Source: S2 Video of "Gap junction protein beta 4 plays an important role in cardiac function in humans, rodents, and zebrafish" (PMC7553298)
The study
The authors examine a patient with severe familial hypertrophic cardiomyopathy who is homozygous for a GJB4 variant, E204A. They study GJB4 in cultured cells, rodent and human hearts, zebrafish, and cardiomyocytes made from the patient's induced pluripotent stem cells (iPSCs).

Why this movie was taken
It is one of two movies (S1 and S2) used to compare spheres of iPSC-derived cardiomyocytes from the patient with those from a control human line, 201B7. The iPSCs were formed into embryoid bodies, dissociated on day 3, re-aggregated and cultured further; movies were recorded on day 20 of differentiation, before fixation and staining. The file has no caption: this is probably the patient (GJB4-E204A) sphere, judging only by order, but it could be the control. Single greyscale transmitted-light view, with no fluorescent marker; dense cell aggregates look dark. 200 frames; frame interval and scale are not given.

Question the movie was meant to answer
What is the shape of the cell aggregate, and does it move; if so, where, and with what rhythm?

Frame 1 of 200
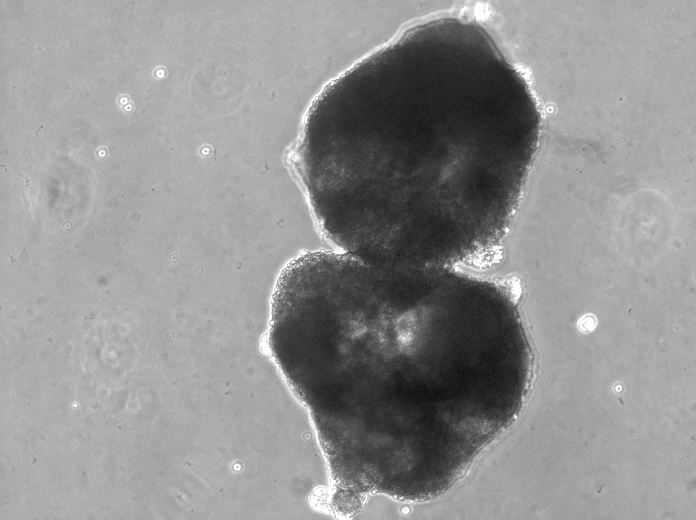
Two clumps of iPSC-derived cells, about three weeks into cardiac differentiation, have joined at a neck to form one bilobed aggregate. Spheres re-aggregated from dissociated embryoid bodies commonly fuse where they touch, as cadherin contacts form between them. Tissue spans the neck here, but a still frame cannot show whether the lobes are electrically coupled.

In such cultures, immature cardiomyocytes usually pace themselves: each action potential admits calcium, which triggers further release from the sarcoplasmic reticulum, and the sarcomeres shorten. Gap junctions pass the depolarisation between neighbours, so a well-coupled aggregate beats as a unit. GJB4 is a connexin, so the E204A variant could plausibly disturb this spread. The movie tests whether tissue moves, where, and whether both lobes share a rhythm; it cannot by itself separate faulty coupling from weak contractility or a patchy supply of cardiomyocytes.

The lobes are irregular rather than spherical. Most of the tissue is thick and packed enough to block light, while the paler centre of the lower lobe is probably thinner, looser or fluid-filled. A smooth, sharp margin suggests a cohesive surface layer, and the refractile rounded cells clinging to it and lying free nearby are probably shed or dying. One frame cannot reveal beating or identify the cardiomyocytes.

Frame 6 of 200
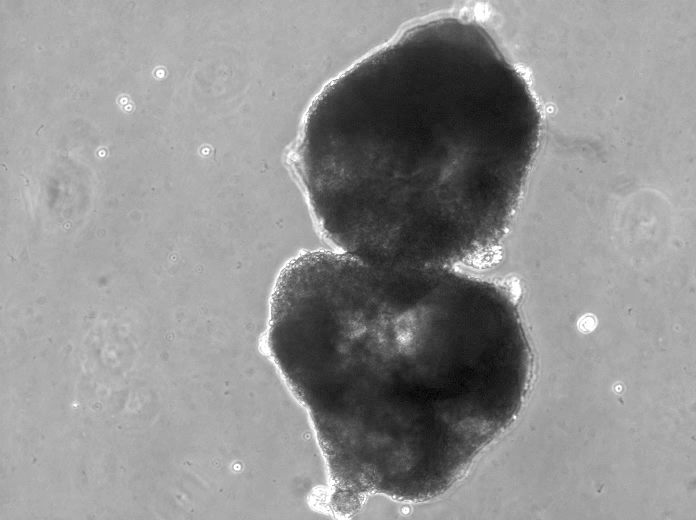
The aggregate stays mechanically quiet over these six frames. Both lobes keep their outlines, the neck neither narrows nor shifts, and the pale centre of the lower lobe holds its texture and position. Any cardiomyocytes present are therefore not shortening together strongly enough to deform the tissue visibly.

This fits the resting phase between spontaneous beats, when calcium has been pumped back into the sarcoplasmic reticulum or out of the cell and the sarcomeres are relaxed. It fits equally well with tissue that does not beat, or with contractions too weak or too deep in the opaque tissue to show. Because the frame interval is unknown, six still frames could be a small part of one beat cycle, so they say nothing yet about rhythm, coupling between the lobes or an effect of GJB4-E204A.

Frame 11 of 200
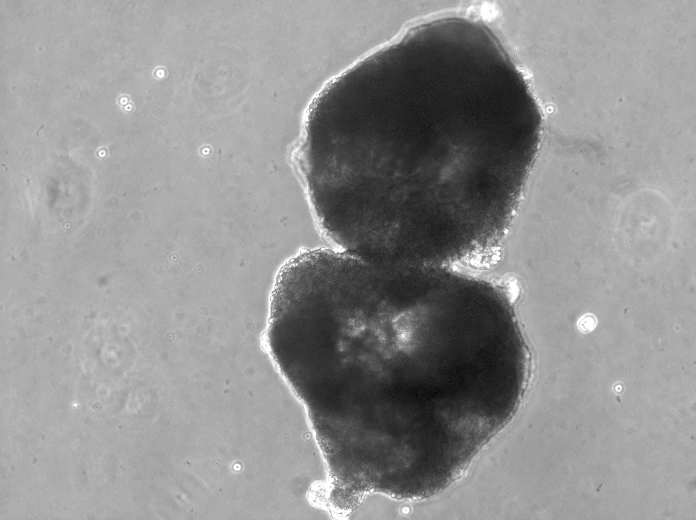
The aggregate has probably begun to contract. It holds nearly still to frame 8; the lower lobe's free end then draws toward the neck at frame 9, and the upper lobe follows about a frame later. By frame 11 the lower lobe has lost about 1% of both its width and its length, and its pale centre looks slightly broader. The upper lobe narrows by about 1% and lengthens as its left flank is drawn in and its free tip sweeps right. Free cells nearby stay put, so stage drift cannot explain this.

Cardiomyocytes are probably shortening as calcium frees their actin filaments for myosin binding. This favours the earlier reading of quiet as rest between beats over non-beating tissue.

The upper lobe moves most at its tip, the part farthest from the neck, so it probably contracts itself rather than only being pulled by its partner. The one-frame lead hints that excitation starts in the lower lobe, but mechanical onset is not electrical onset, and one event cannot show coupling. Relaxation and a repeat are needed to confirm a beat.

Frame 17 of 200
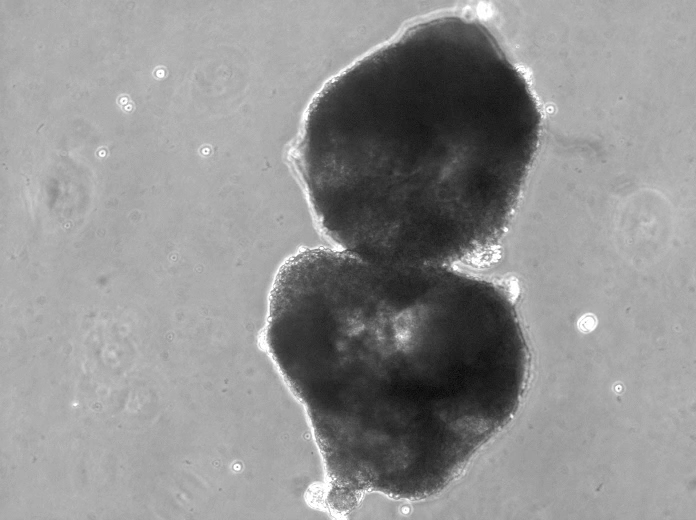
The aggregate is now relaxing, so the displacement that began near frame 9 was probably a contraction. The lower lobe's lengthwise shortening peaks first, near frame 10, and is half released by about frame 13. The widths of both lobes are narrowest near frame 13 and half recovered between about frames 15 and 16. By frame 17 the upper lobe's flank and tip have mostly swung back, the lower lobe has spread again, and its pale centre has softened. Free cells still hold their places.

The return, some five to seven frames, is slower than the onset of about one to four, as expected if cardiomyocytes shorten quickly on calcium release but relax as SERCA and the sodium-calcium exchanger clear calcium, myosin detaches and the stretched tissue recoils. Heart microtissues with sarcomere mutations of hypertrophic cardiomyopathy relax slowly (PMC6335568), but without a frame interval or a control this asymmetry cannot be called abnormal.

The staggered peaks suggest that regions of the lower lobe do not shorten all at once. Both lobes recover over overlapping frames, which fits a shared beat. A second contraction is needed to establish rhythm.

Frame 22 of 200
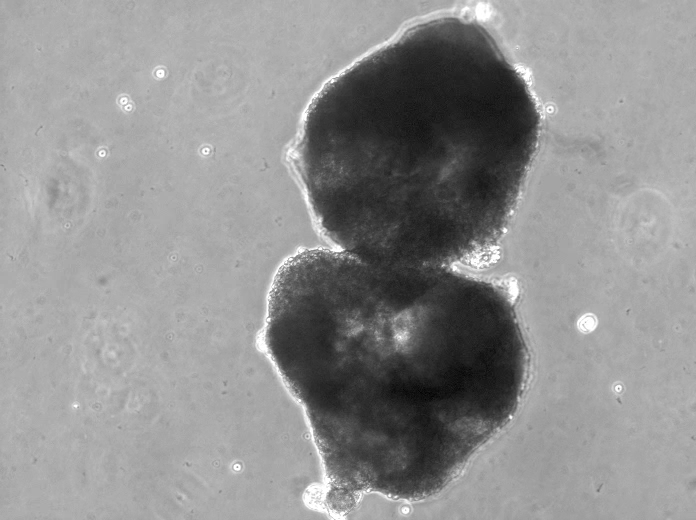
Both lobes are finishing their relaxation and settling into rest. At frame 17 the upper lobe still kept roughly a quarter of its narrowing and the lower lobe somewhat less; by about frame 22 both are close to their resting dimensions. This slow tail probably reflects removal of the last calcium, detachment of remaining cross-bridges, and viscoelastic recoil of the cells and matrix.

The aggregate does not return exactly to where it began. Both sides of the lower lobe and its lower tip end slightly further left, and the left flank of the whole pair sits slightly higher, so the two lobes have turned together by a little over half a degree. This is a displacement of the body as a whole, not delayed relaxation of the lower lobe, and it carries no information about conduction or GJB4 coupling. The beat has probably nudged a loosely held aggregate.

No second contraction has begun. The contraction and recovery occupied roughly a dozen frames, but the beat interval, and whether it is regular, remain unknown.

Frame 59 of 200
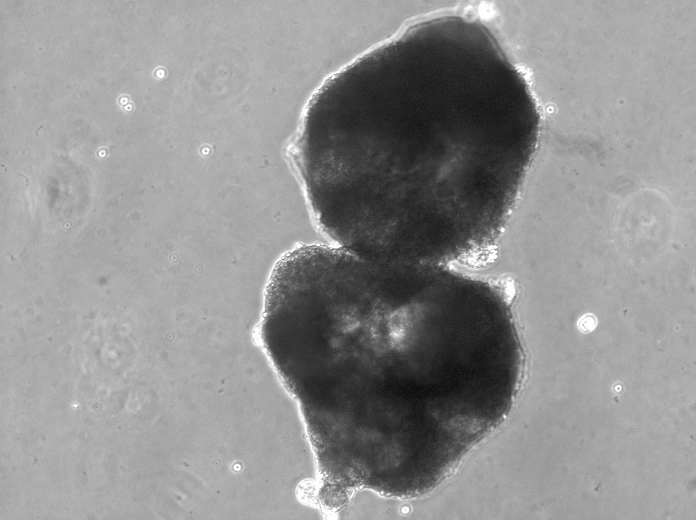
The cardiomyocytes have contracted twice more. The lower lobe begins shortening at frame 30 and again at frame 51, each time with the upper lobe following within about a frame, and each contraction has largely relaxed within about ten frames; by frame 59 the second is nearly over. With the first onset at frame 9, contractions come 21 frames apart, so the tissue probably fires spontaneous, regularly spaced action potentials that re-trigger calcium release. Both lobes deform in every beat, which makes a shared rhythm likely.

The whole aggregate also keeps turning. Between beats the lobes keep their sizes and the angle between them, yet the pair has rotated by more than another half degree, about a point near the upper lobe's right flank. The lower lobe's tip moves furthest because it lies furthest from that point. The flank is probably held to the dish while the rest slides. Most of the turn is left behind after each contraction, so beating probably pushes it. It is not lasting contraction or bending at the neck, and says nothing about GJB4 coupling.

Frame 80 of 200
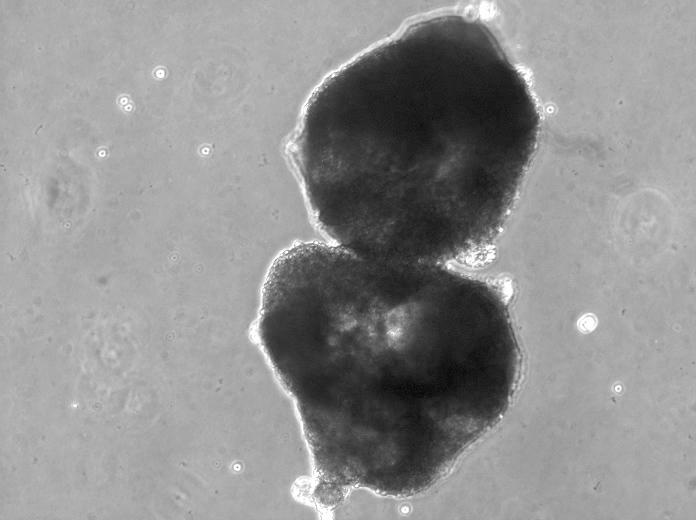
The cardiomyocytes rest until about frame 71, then contract and relax again. The lower lobe's free end draws in at frame 72, and the upper lobe's left flank and tip follow by about frame 73. Both lobes are most narrowed near frames 75–76, and most of the change has reversed by frame 80. The onset falls 21 frames after the previous one, so pacemaking is holding a steady interval.

The lower lobe again leads by about one frame, as it did in the three earlier beats. Excitation probably starts there and reaches the upper lobe soon afterwards. A lag this consistent is unlikely to be chance, but it may reflect where contraction is strongest or a delay in shortening as much as conduction, so it cannot be read as slowed GJB4-dependent spread. The upper lobe's tip, far from the neck, sweeps most, which favours active contraction there; a mechanical trigger from one lobe to the other is still possible.

The joined pair turns a little further as one body, its lower tip moving furthest, while both lobes return to nearly their previous resting sizes.

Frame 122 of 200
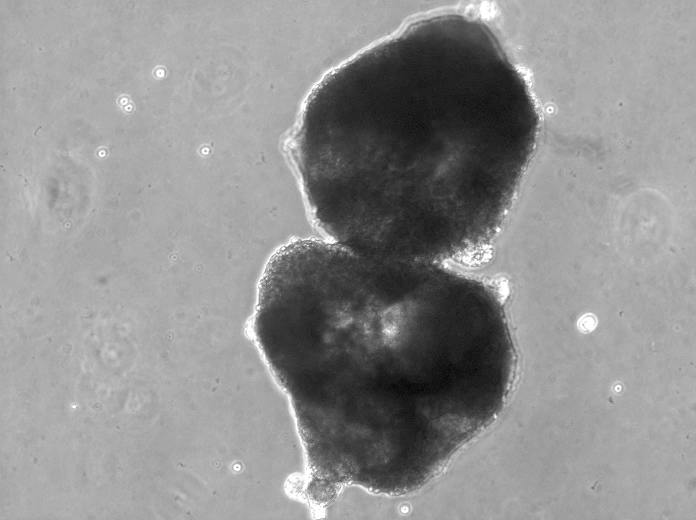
The cardiomyocytes keep their rhythm through two more contractions, beginning at frames 93 and 114. Each follows the last by 21 frames. Both lobes narrow in each beat, the lower lobe's free end again moving about a frame before the upper lobe, and by frame 122 both have nearly relaxed from the second. Repeating this order and interval points to a stable pacemaker, probably within the lower lobe, with the upper lobe following it.

Such entrainment usually comes from electrical contacts when cardiomyocytes touch, but separate cardiac spheroids have also synchronised through mechanical coupling alone (PMC8313529). The movie therefore supports a shared beat without showing whether gap junctions carry it across the neck.

The whole aggregate has turned further, by about one degree over this stretch, still around the upper lobe's right flank. The upper lobe's left flank rises while the lower lobe swings left, and the angle between them is unchanged, so the pair moves as one body rather than closing at the neck. Free cells hold their places. The neck stays joined, and the resting lobes show no appreciable shortening.

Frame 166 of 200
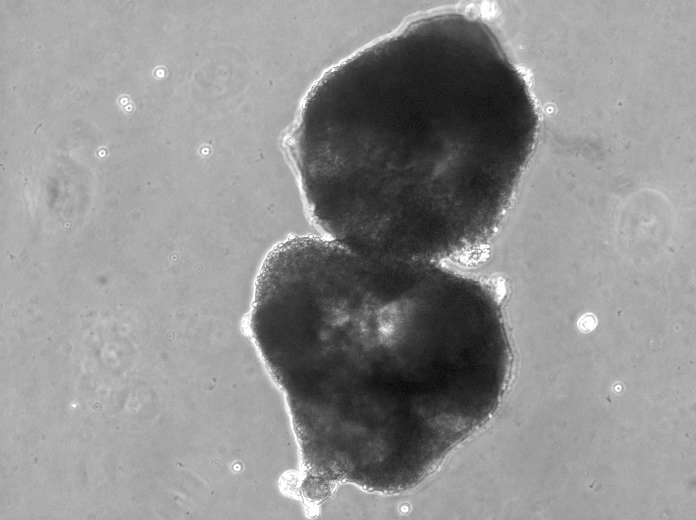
The cardiomyocytes contract twice more, beginning at frames 136 and 157. The aggregate lies near rest between these beats, about frames 148 to 155; then the lower lobe's free end draws in at frame 157, the upper lobe narrows by frame 158, and both have nearly relaxed by frame 166. Rapid calcium release followed by slower reuptake and cross-bridge detachment would produce this asymmetry, but it cannot be called prolonged without a control.

All eight contractions so far have come 21 or 22 frames apart, so pacemaking is stable to within about a frame. Every one has involved both lobes, in the same order and with the same short lag. A partial block at the neck might show as skipped beats or a wandering delay in the upper lobe, and neither appears. This makes dependable capture of the upper lobe likely, though electrical and mechanical transmission remain unseparated.

The pair has turned slightly further as one body, now advancing less per beat than at the start. Between beats the lobes keep nearly the same size, with no sign of lasting contraction or obvious further fusion.

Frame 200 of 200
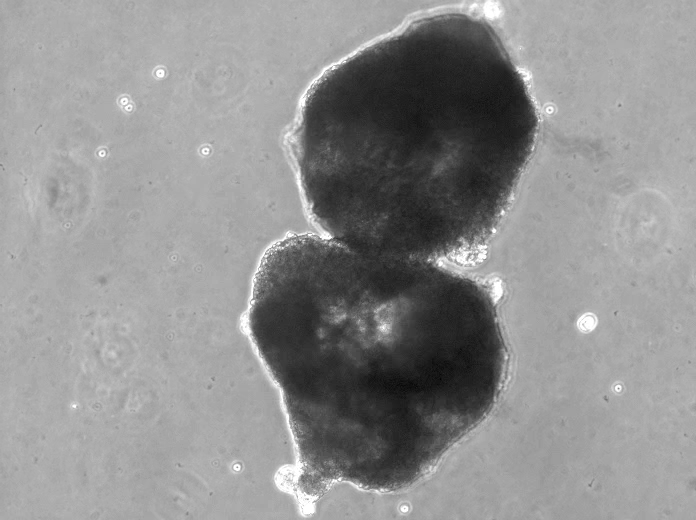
The cardiomyocytes complete another beat, and the movie ends as they contract again. The lower lobe starts shortening at frame 178 and the upper follows by frame 179. Both relax mainly over frames 182–188 and stay near rest to frame 198. At frame 199 the lower lobe's free end draws in once more, and by frame 200 the upper lobe's left flank has moved inward and its tip has swept aside.

These contractions start 21 frames apart, so pacemaking has stayed steady across all ten beats, though without a frame interval no rate follows. Both lobes contracted in every beat, with the lower lobe about a frame ahead whenever the full beat could be timed. A shared rhythm, probably started in the lower lobe, is therefore well supported; electrical transmission across the neck is not directly shown, since mechanical entrainment could contribute.

The joined pair has turned by a little over four degrees in all, around the upper lobe's right flank. The aggregate beats as an irregular, bilobed unit; if it is the patient's, GJB4-E204A does not abolish beating or its regularity here, but subtler coupling defects would escape this view.

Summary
This aggregate of iPSC-derived cells beats spontaneously as two joined, irregular lobes. Immature cardiomyocytes probably pace themselves, with action potentials releasing calcium and sarcomeres shortening. Contractions start at frames 9, 30, 51, 72, 93, 114, 136, 157, 178 and 199. In each, the lower lobe shrinks by about 1.4% in both length and width, while the upper lobe narrows by about 1.3% and lengthens slightly. Shortening takes about one to four frames and relaxation about five to seven; the tissue is more than half contracted for four to six frames of each 21-frame cycle, and rests for roughly the second half. Both lobes take part in all ten beats, the lower lobe's free end moving about a frame before the upper lobe. Meanwhile the whole aggregate turned by about 4.4 degrees around the upper lobe's right flank, as one body. The neck stayed intact, and the lobes did not visibly fuse further.

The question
The movie answers this clearly for shape and rhythm, and partly for where movement originates. The aggregate is bilobed and irregular, not a sphere. It moves in both lobes: the lower lobe's margins draw in, while the upper lobe's left flank moves inward and its free tip sweeps right (rest at frame 8 against contraction at frame 12). The ten onsets are 21 or 22 frames apart, regular to within about a frame; no rate follows without a frame interval. The lower lobe led in all nine complete beats, so excitation probably starts there. The upper lobe probably contracts actively, because its largest movement is at the end farthest from the neck. The companion movie shows a single, knobbly aggregate with four contractions, near frames 30, 84, 139 and 182. It is less frequent per frame and less even, but neither movie's line nor frame interval is known, so the difference cannot be assigned to GJB4-E204A.

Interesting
1. The aggregate turns mostly in steps: much of each advance of about 0.3–0.6 degrees is left behind after a contraction, with a smaller creep between beats. The lobes turn equally, so this is not bending at the neck. Beating probably ratchets an aggregate held to the dish near the upper lobe's right flank. I am fairly sure of the shared turn, less of its cause. Tracking it before and after stopping beats with blebbistatin would test this.

2. The lower lobe shortens lengthwise first and is narrowest about three frames later. Contraction may spread from its free end toward the neck, or differently placed cardiomyocytes may pull against each other. The pale centre looks only slightly broader early in the beat (about 4%), then smaller, so lasting stretch of a thin core is not supported. Fast calcium imaging would show where each beat starts, and troponin staining where cardiomyocytes lie.

3. The one-frame lag between lobes recurs in every complete beat and no beat is dropped. Electrical coupling across the neck is plausible, but separate cardiac spheroids can synchronise mechanically (PMC8313529). Calcium imaging under blebbistatin would separate these, and a gap junction blocker would test dependence on the junction.

